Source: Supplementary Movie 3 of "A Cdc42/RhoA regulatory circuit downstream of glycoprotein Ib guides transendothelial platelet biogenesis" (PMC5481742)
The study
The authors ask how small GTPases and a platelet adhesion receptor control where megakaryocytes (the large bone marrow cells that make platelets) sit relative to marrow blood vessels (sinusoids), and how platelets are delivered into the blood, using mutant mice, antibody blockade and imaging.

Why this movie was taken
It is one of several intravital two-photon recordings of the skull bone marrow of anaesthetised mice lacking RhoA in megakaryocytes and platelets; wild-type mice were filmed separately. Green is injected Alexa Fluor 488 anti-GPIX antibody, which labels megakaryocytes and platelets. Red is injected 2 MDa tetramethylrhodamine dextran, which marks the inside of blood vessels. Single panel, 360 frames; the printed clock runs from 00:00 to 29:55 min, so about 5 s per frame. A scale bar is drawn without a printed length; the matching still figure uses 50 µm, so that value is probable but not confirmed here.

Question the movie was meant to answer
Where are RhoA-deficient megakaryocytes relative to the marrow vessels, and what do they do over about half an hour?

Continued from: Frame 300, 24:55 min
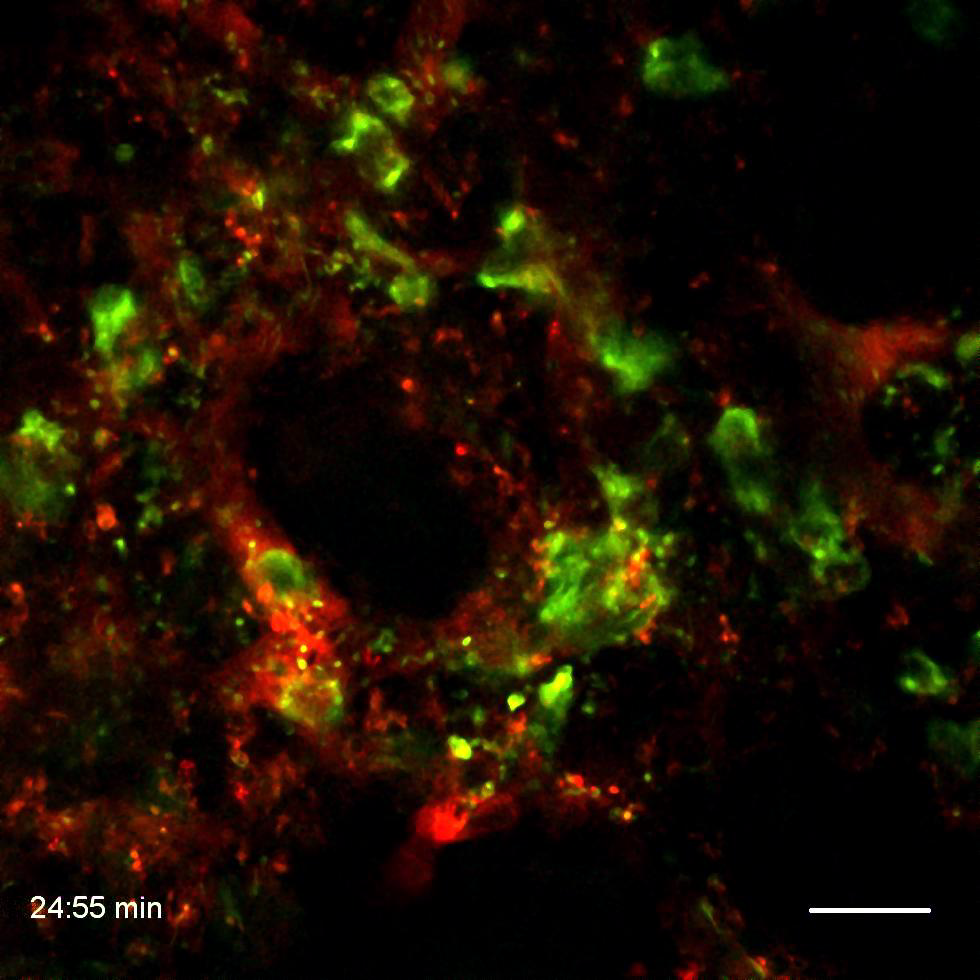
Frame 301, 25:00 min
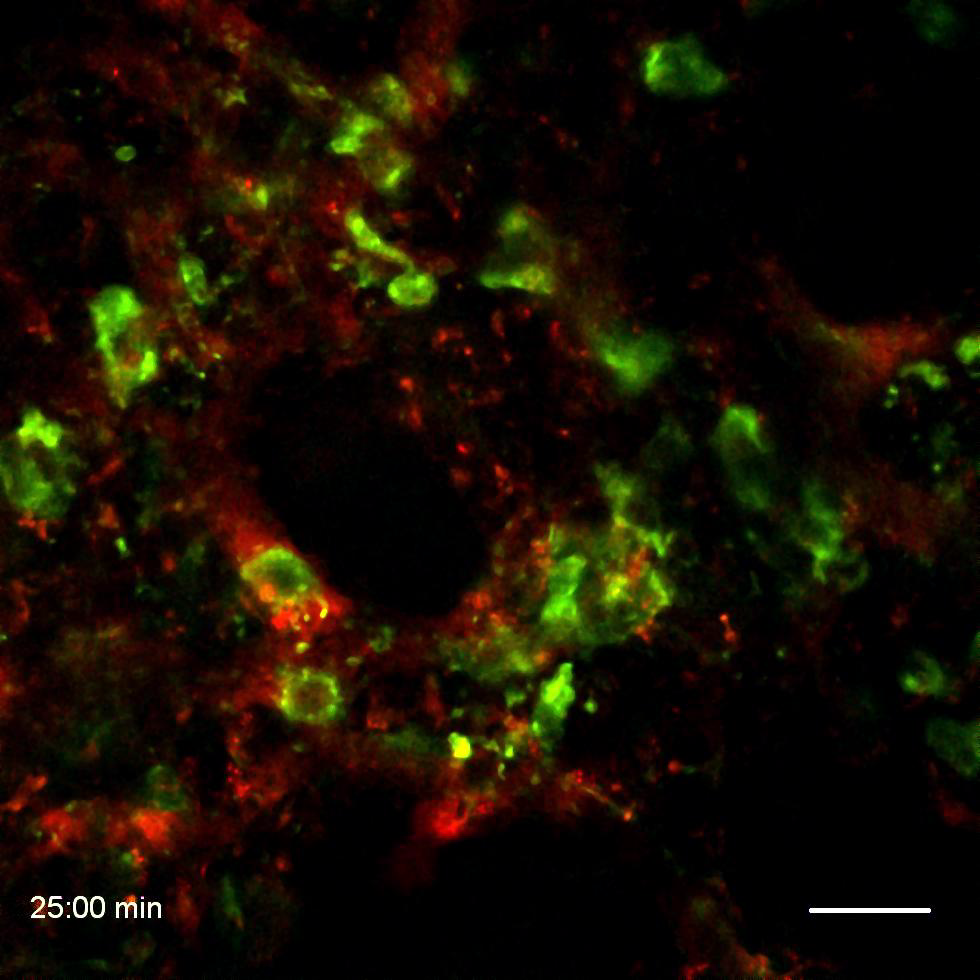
Both megakaryocytes beside the oval unlabelled area stay put over these five seconds, and most of the change is probably the optical plane shifting as the tissue moves. The lodged cell regains a broad GPIX-positive profile, supporting the view that its smaller outline at 24:55 was not real shrinkage. Its neighbour shows a nearly complete rim again. Elsewhere, an elongated GPIX-positive piece stands out within the large cluster, distant megakaryocytes sharpen or change outline, and dextran patches appear in the lower marrow, all too widespread for one local process.

Dextran between the two cells dims and most of the small GPIX-positive bodies there disappear, leaving a few against the lodged cell's near end. Flow could clear platelets this quickly, but the simultaneous plane change prevents calling it washout or release. The dextran overlap that made me doubt the neighbour's position is mostly gone, so that cell more likely borders the lumen than occupies it, though one plane cannot settle this.

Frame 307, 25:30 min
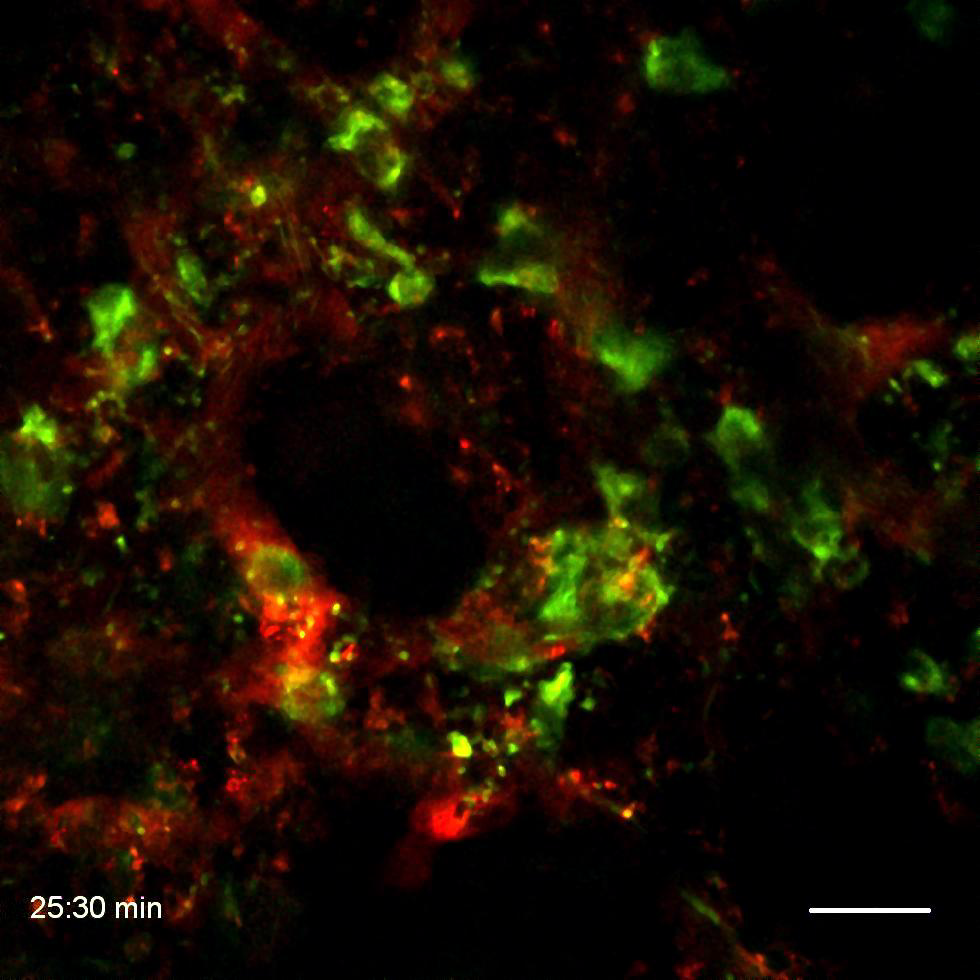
Plasma again fills the space between the two megakaryocytes beside the oval unlabelled area, and small GPIX-positive bodies, probably platelets or proplatelet fragments, return with it. Few bodies remain there at 25:10 and 25:15. Dextran then broadens toward the neighbouring megakaryocyte by 25:20, and at 25:25 several bright bodies lie along the channel edge and against that cell. By 25:30 they are already rearranged, so they are probably carried in moving blood rather than fixed to either cell. Dark gaps in the bright dextran may be unlabelled blood cells.

Neither megakaryocyte changes position, and no body is seen detaching from one. Both lose rim contrast as dextran strengthens, while distant megakaryocytes and vessels also change, so the plane has probably returned near its 24:55 depth. Dextran overlaps the neighbour again, so I was too quick to favour it merely bordering the lumen; its relation to the vessel seems to depend on depth and remains unsettled.

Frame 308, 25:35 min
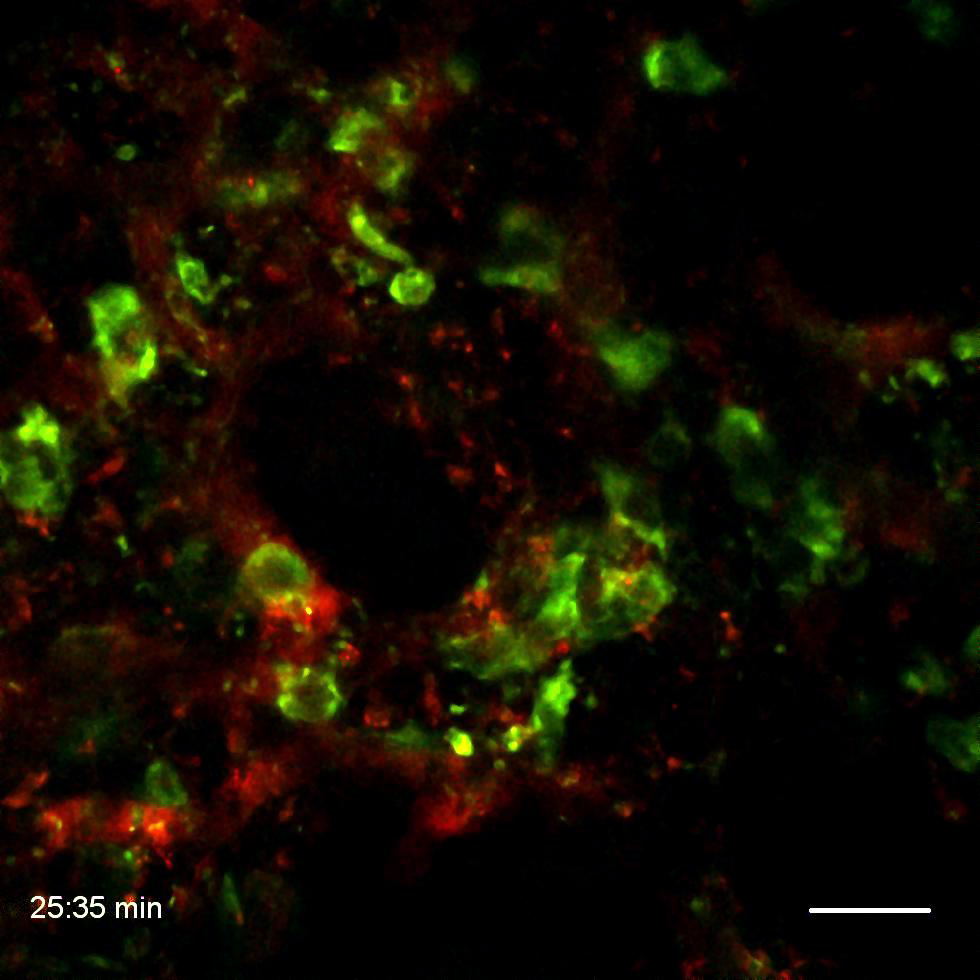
Both megakaryocytes beside the oval unlabelled area hold their positions, and the tissue has most likely slipped back to about the depth seen at 25:00. The lodged cell regains a broad GPIX-positive profile and its neighbour an almost closed rim. Distant megakaryocytes fill out at the same moment, a dextran-rich stretch appears in the lower marrow, and plasma signal fades in the vessel below the large cluster. No single cellular event would do all this in five seconds.

Strong dextran still presses against the lodged cell's near end, so its contact with plasma survives the depth change, supporting an intraluminal position. The neighbour loses most of its overlap again, so it probably borders the vessel at this depth and lies over or under plasma at the other. Most small GPIX-positive bodies between them are gone, apart from a bright one beside the lodged cell, and the depth change is enough to explain that loss. Their rearrangement between 25:25 and 25:30 is different: the rest of the tissue hardly changed then, so movement in blood remains the better reading of that step.

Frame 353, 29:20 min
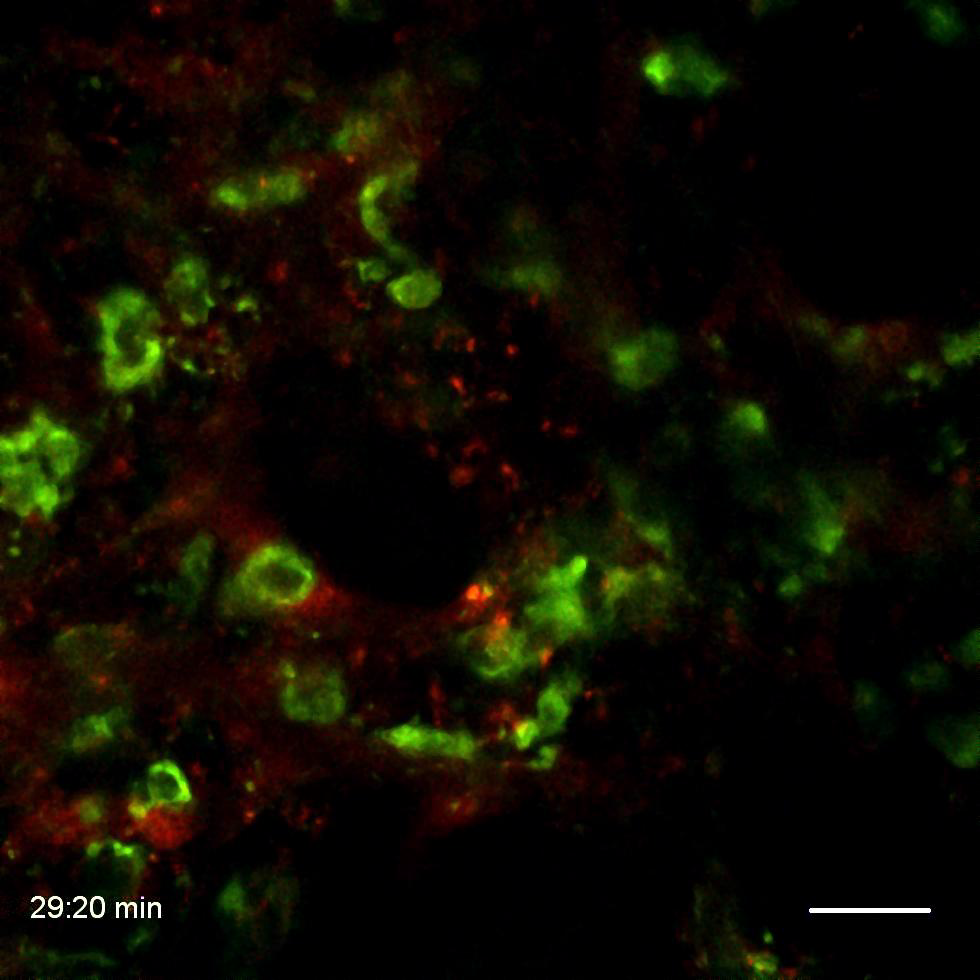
Both megakaryocytes beside the oval unlabelled area stay in place for nearly four minutes, so the lodged cell remains held and has not been swept away or visibly broken up. A knobbed, proplatelet-like strand about 25 µm long, if the bar is 50 µm, reaches from the neighbour toward the lodged cell's plasma wedge at 26:05 and is gone five seconds later, so it was either a brief process or a piece in passing blood. Small GPIX-positive bodies still gather in the wedge at 26:40.

The tissue deepens in steps, at about 26:05, 26:50 and 27:45, then stays steady. The lodged cell shows a crisp GPIX-positive rim around a dark interior by 27:30, as expected for an intact cell cut through its middle, while its neighbour's rim blurs. Dextran at the lodged cell's near end shrinks to a wedge and most bodies vanish, but depth alone could explain both.

Below the neighbour, an elongated megakaryocyte that had been a faint glow in the same spot sharpens into a strong ribbon-like profile by 27:30 and persists. It lies far from the ribbon that broke up on the lower vessel, so it is a different cell brought into focus. Across the oval area, the protrusion of the rounded megakaryocyte remains attached and curves to nearly 50 µm, though the new depth may reveal part of that length.

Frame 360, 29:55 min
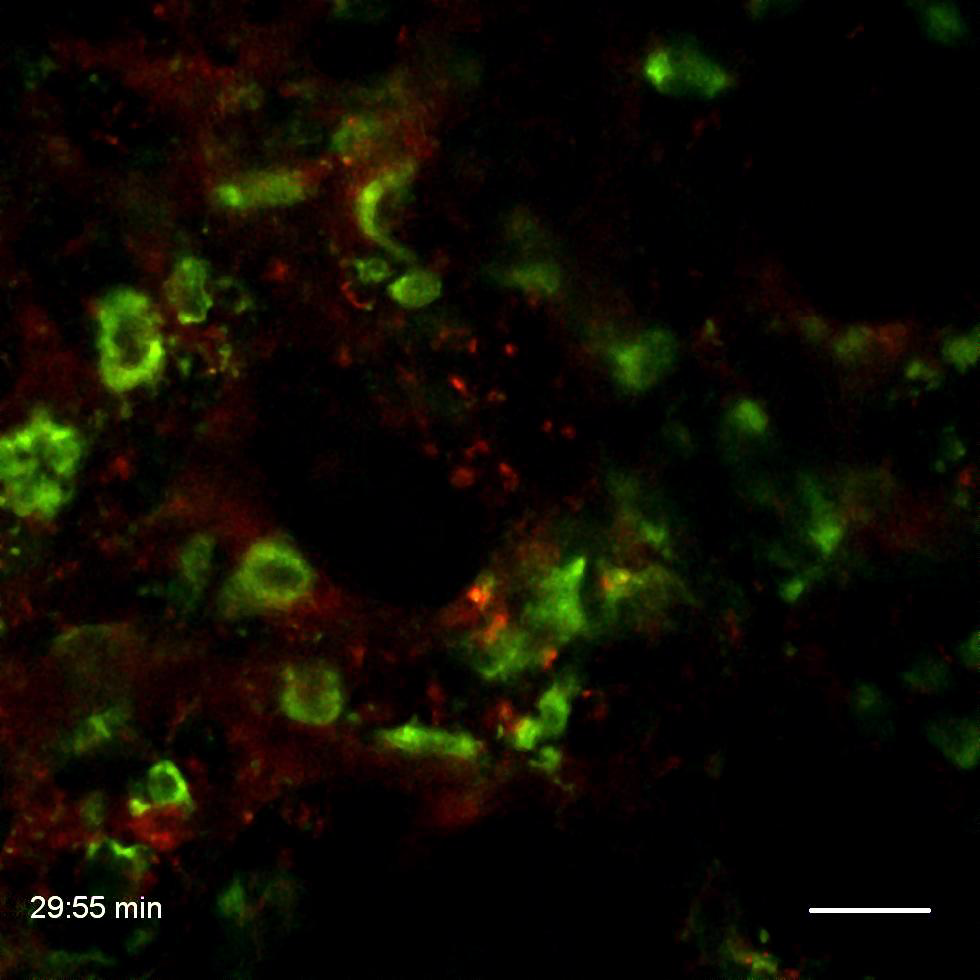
The lodged megakaryocyte ends the movie still intact in the plasma-filled channel beside the oval unlabelled area, with its GPIX-positive rim closed and its position unchanged over these 35 seconds. Blood probably still trickles past it. Tiny GPIX-positive bodies, likely platelets, appear in the dextran wedge at its near end around 29:30 to 29:45 and are gone by 29:55, when the wedge also dims although dextran elsewhere hardly changes. The plasma pool beside the small rimmed cell in the lower marrow also carries bodies that differ from one moment to the next. Cell outlines change little meanwhile, so the bodies are probably moving in blood.

The elongated megakaryocyte below the neighbour persists, neither fragmenting nor detaching, and the rounded cell across the oval area keeps its curved protrusion. Overall, the movie supports a RhoA-deficient megakaryocyte sitting inside a sinusoid and moving there for a time. It shows neither its crossing of the endothelium nor platelet release from an identified cell, although one large GPIX-positive ribbon did break up along the lower vessel. Attributing this to RhoA loss requires comparison with wild-type marrow.

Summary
Megakaryocytes normally sit outside marrow sinusoids and pass proplatelets or larger protrusions through the endothelium into flowing blood. Here, RhoA-deficient, GPIX-positive cells are scattered through the marrow, and most hold position for 30 minutes apart from common tissue drift. The exception lies in the dextran-filled channel beside the oval unlabelled area, probably bone. A dim body that becomes clear there by 10:15, without sliding in, sharpens by 13:55 into a megakaryocyte-sized cell. It shifts toward a neighbouring megakaryocyte by about 13:15, moves away until about 19:00, slides back roughly 12 µm within a minute just after a tissue jolt at 20:25, then stays lodged and intact to 29:55. This resembles a loosely held cell rocked by changing flow or pressure, with little net displacement, although crawling is not excluded. On the lower vessel, a GPIX-positive ribbon curls, divides and disappears between about 03:35 and 06:00, probably a proplatelet or large fragment breaking up in blood. Across the oval area, a rounded megakaryocyte draws out a thick protrusion from about 18:00, reaching about 35 µm by 24:55. Small GPIX-positive bodies and short-lived strands repeatedly pass through or gather in plasma near the lodged cell. Depth shifts, especially at 24:30 to 25:35 and 26:05 to 27:45, account for much of the other change.

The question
The movie answers it partly. One megakaryocyte very probably lies inside a sinusoid: dextran borders both its ends at 13:55 and 21:25, and it moves along that channel while its neighbour stays. Other megakaryocytes lie against vessels or apart from visible dextran, but a single, shifting plane leaves several undecided, including the neighbour (compare 21:25 with 25:30). Over half an hour most stay put, one extends a protrusion, and the intraluminal cell rocks, lodges and remains whole. Neither passage through endothelium nor release from an identified cell is seen; the ribbon's break-up is the nearest to release. Staying put is not peculiar to the mutant: wild-type megakaryocytes are almost sessile (PMC5527048), and in the wild-type recording of this study they also hold position, two of them overlapping vessel dextran. Overlap in one plane is therefore weak evidence, and movement along the lumen is stronger. Blaming RhoA loss needs counts across mice.

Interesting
First, the intraluminal cell reverses twice (about 14:00 and 20:25) and then lodges. Flow in this sinusoid may be weak or change direction, with the cell as a partial plug. I am fairly sure of the movement, less of its cause. Fast line scans of labelled red cells, with z-stacks, would test it.

Second, small GPIX-positive bodies recur in plasma at the lodged cell's near end (14:30, 24:55, 25:30), and strands there last only seconds. Slow flow may trap platelets and proplatelet pieces, or nearby cells may shed them. Their presence is fairly certain, their source unknown. Photoconverting the lodged cell would show whether its label appears in them.

Third, the rounded megakaryocyte's protrusion lengthens while its body stays still. It resembles the 4 to 10 µm wide protrusions that other work finds entering sinusoids (PMC6211653). In a companion recording of the same field it is drawn out into a long thread, so real extension is likely; whether it lies in a lumen is unknown. An endothelial label with z-stacks would tell.

Fourth, bright dextran spots persist outside clear vessel outlines (29:55). Endothelium or macrophages may have taken up dextran, or these may be capillary cross-sections. I am only tentatively confident; endothelial and macrophage labels would distinguish them.

